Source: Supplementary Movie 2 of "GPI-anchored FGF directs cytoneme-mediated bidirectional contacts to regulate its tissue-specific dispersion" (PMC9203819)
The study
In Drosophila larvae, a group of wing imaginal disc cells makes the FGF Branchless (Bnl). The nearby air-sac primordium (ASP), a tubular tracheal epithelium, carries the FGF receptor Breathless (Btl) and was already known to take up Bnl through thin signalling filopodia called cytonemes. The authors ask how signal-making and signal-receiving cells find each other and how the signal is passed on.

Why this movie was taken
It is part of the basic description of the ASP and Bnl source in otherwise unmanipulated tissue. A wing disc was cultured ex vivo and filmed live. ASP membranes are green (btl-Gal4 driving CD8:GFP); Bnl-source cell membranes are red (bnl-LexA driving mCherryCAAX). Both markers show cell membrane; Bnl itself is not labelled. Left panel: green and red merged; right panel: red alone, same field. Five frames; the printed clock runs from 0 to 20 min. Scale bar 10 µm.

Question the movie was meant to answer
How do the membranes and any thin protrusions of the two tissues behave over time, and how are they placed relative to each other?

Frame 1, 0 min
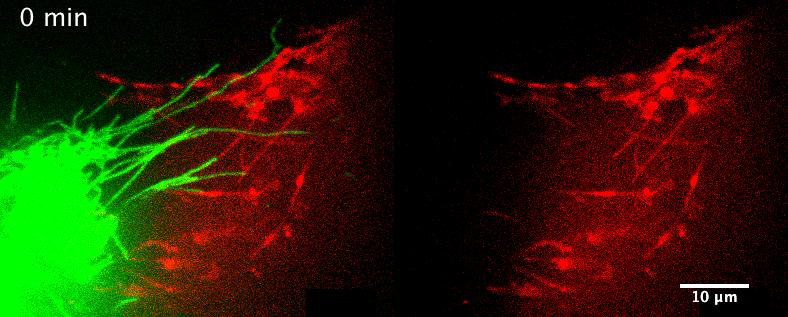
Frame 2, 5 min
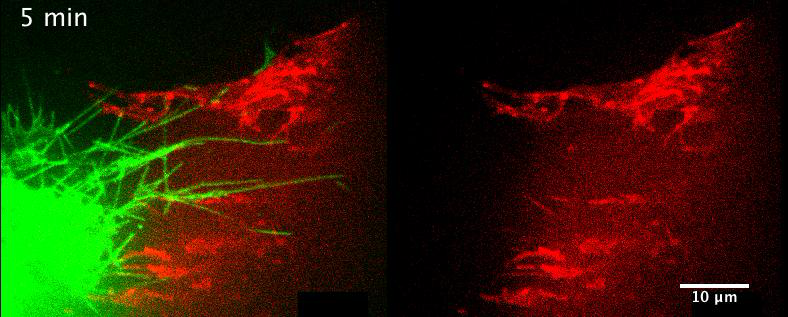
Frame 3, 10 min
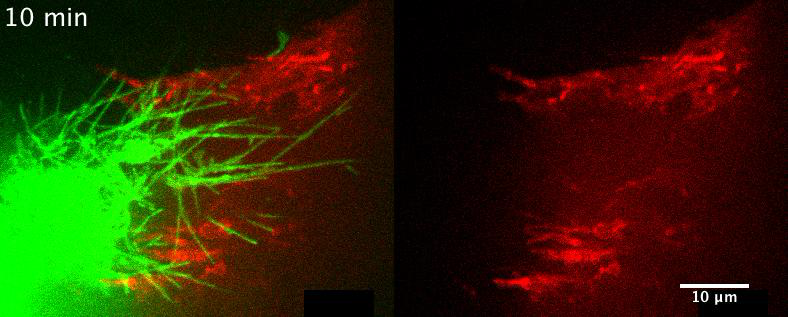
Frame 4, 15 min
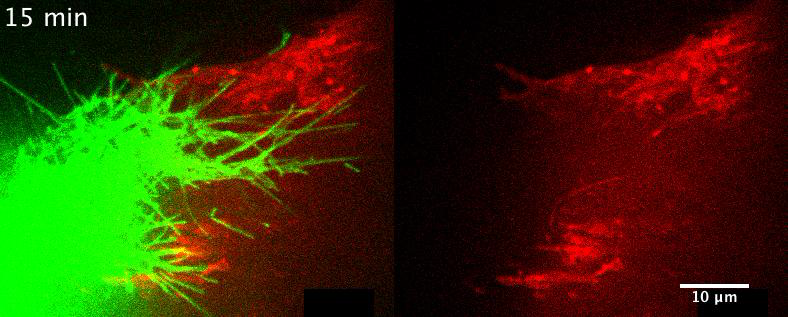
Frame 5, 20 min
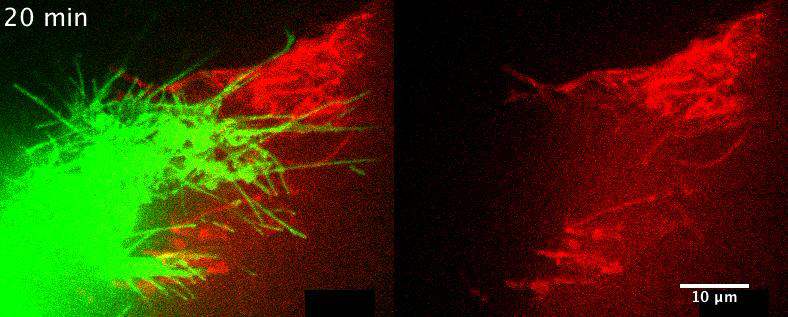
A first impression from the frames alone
ASP membrane fills the gaps between cytonemes as a perforated sheet while the distal tips barely advance. Seen: a 4-5 µm patch at the root of the middle bundle at 10 min is merged into a broad dense front by 15 min. At 20 min a sheet with rounded holes spans gaps that were open, while the farthest tips gain only about 2 µm. Inference: cytonemes may act as a scaffold along which lamellar membrane spreads and the epithelial front advances, linking a signalling protrusion to tissue growth. ASP tilt or drift into focus is a serious alternative, because the opposite flank filled and then thinned again.

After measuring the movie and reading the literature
Gaps between air-sac cytonemes fill within minutes
In one cultured fly disc (1 of 1), the space between thin signalling fingers of the air-sac primordium filled with bright membrane over about 10 minutes while the finger tips hardly moved, but these flat images cannot tell a spreading sheet from crowded crossing fingers or tissue tilting into view.

The test that would decide this finding, single optical planes at each time, could not be run, and two other wild-type image series in the paper speak against a general rule. What follows holds for one disc.

The air-sac primordium (ASP) reaches toward FGF-making disc cells with thin cytonemes. The first reader saw the gaps between them fill as a perforated sheet from 10 to 20 min while tips stayed put, and suggested a scaffold.

The filling is seen. After alignment, the filled upper area goes from 7,407 to 13,635 px between 10 and 15 min, then 12,515 at 20 min; in the middle band the front advances 4.5-5 µm per 5 min while the farthest tips move about 1 µm. Two green marks agree within 0.3 µm over this time; one red-channel method disagrees by 0.7 µm. A 1.3-fold brightening is too small to explain it.

What fills the gaps is not settled. Small holes and pale plates are visible at 20 min, but hole counts depend on threshold. Overlaying copies of the filament-only part of the 10 min frame gives similar wall widths and occupancy. Against pure crowding, no single number of copies fits everything, and the real region is brighter than six copies. The lower flank fills then thins and most of the body's top edge partly returns, which suits a tilting ASP, though a tilt is inferred, not seen.

Other evidence is split. Movie 11, with a membrane-locked FGF, shows pale plates between ASP cytonemes by eye. Movie 6 shows an unregistered front excursion that returns by 150 min. In Supplementary Fig. 1e, with this genotype, a solid tongue becomes filaments, the reverse order; 1f shows no clear webbing. So 0 of 2 other wild-type series repeat it.

The source-paper text, figures and supplements that I opened do not report gap filling; Figs 2-6 and 8-10 were not opened. The nearest opened paper is the source paper itself. The closest behaviour, lamellipodia advancing along filopodia in fibroblasts (PMC4167701), I know only from an abstract opening.

My judgement: crowding plus ASP tilt or edge motion 50%; lamellar webbing 38%; display 8%; growth 4%. The scaffold claim is untested (8%). The original z-stacks should be checked for one continuous thin sheet in single planes at 10, 15 and 20 min.

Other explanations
A. True lamellar webbing (about 38%). FOR: pale plates and small rounded holes at 20 min by eye; brightness above overlaid filaments; pale plates with scalloped edges between ASP cytonemes in Movie 11, 1 of 1 by eye. AGAINST: 0 of 2 other wild-type series; hole counts and shape depend on threshold; filled area slips 8% at 20 min; Movie 11 contacts are abnormally sticky. That cytonemes scaffold such a web is untested even if it exists.
B. Display gain, saturation or haze (about 8%). FOR: 1.3x brightening; 14-18% of the left panel saturated at 15-20 min; a 2-3x gain would mimic the front. AGAINST: measured gain is only 1.3x and new objects appear.
C. Growth or collective advance (about 4%). AGAINST: about 1 µm/min and limited to one lobe. Movie 6, unregistered, runs 200 to 247 px in its first 20 min and then returns to 206 by 150 min: it shows that brief front excursions happen without lasting growth, but not whether they are protrusion or tissue movement.
D. Whole-field drift: disfavoured from 10 to 20 min by the landmarks, with the 0.7 µm disagreement noted. Depth does change the ASP outline in the Movie 9 z-series (85 to 102 px over 65 slices), though no perforated plane is seen there in the slices viewed (altered genotype).

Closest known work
Nearest opened: PMC9203819 (source paper): same tissue, markers and movie; reports cytoneme contact and turnover. Left as possibly new: rapid filling of the gaps between cytonemes with near-static tips, in one disc.
PMC6224196 and PMC5030081 (opened by keyword): ASP cytonemes; passages found describe no lamellae between them; the second notes that shafts widen at the base.
PMC6073991 (opened by keyword): ASP review; filopodia, no webbing in the passages found.
Not opened, abstract openings only: PMC4167701, lamellipodia advancing and retracting along filopodia in fibroblasts, the closest in behaviour but cultured cells on flat substrates; PMC7688310, FGF-dependent lamellipodia in zebrafish lateral line.
Recalled, untested: growth-cone veils, endothelial and tracheal tip-cell lamellipodia.

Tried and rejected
Display gain as sole cause (rescaling). Red phase correlation as the registration (inconsistent upper and lower shifts early, 5 px x disagreement late). Hole shape and count as a sheet test (threshold-dependent). Filament overlay as a complete explanation (does not fit all statistics at once); its windows also differ from the real region, so it is a rough control. Movie 11 front rate (too jumpy). Movie 9 z-series as a depth match (different genotype). Single-hole tracking is impossible at 5 min spacing.

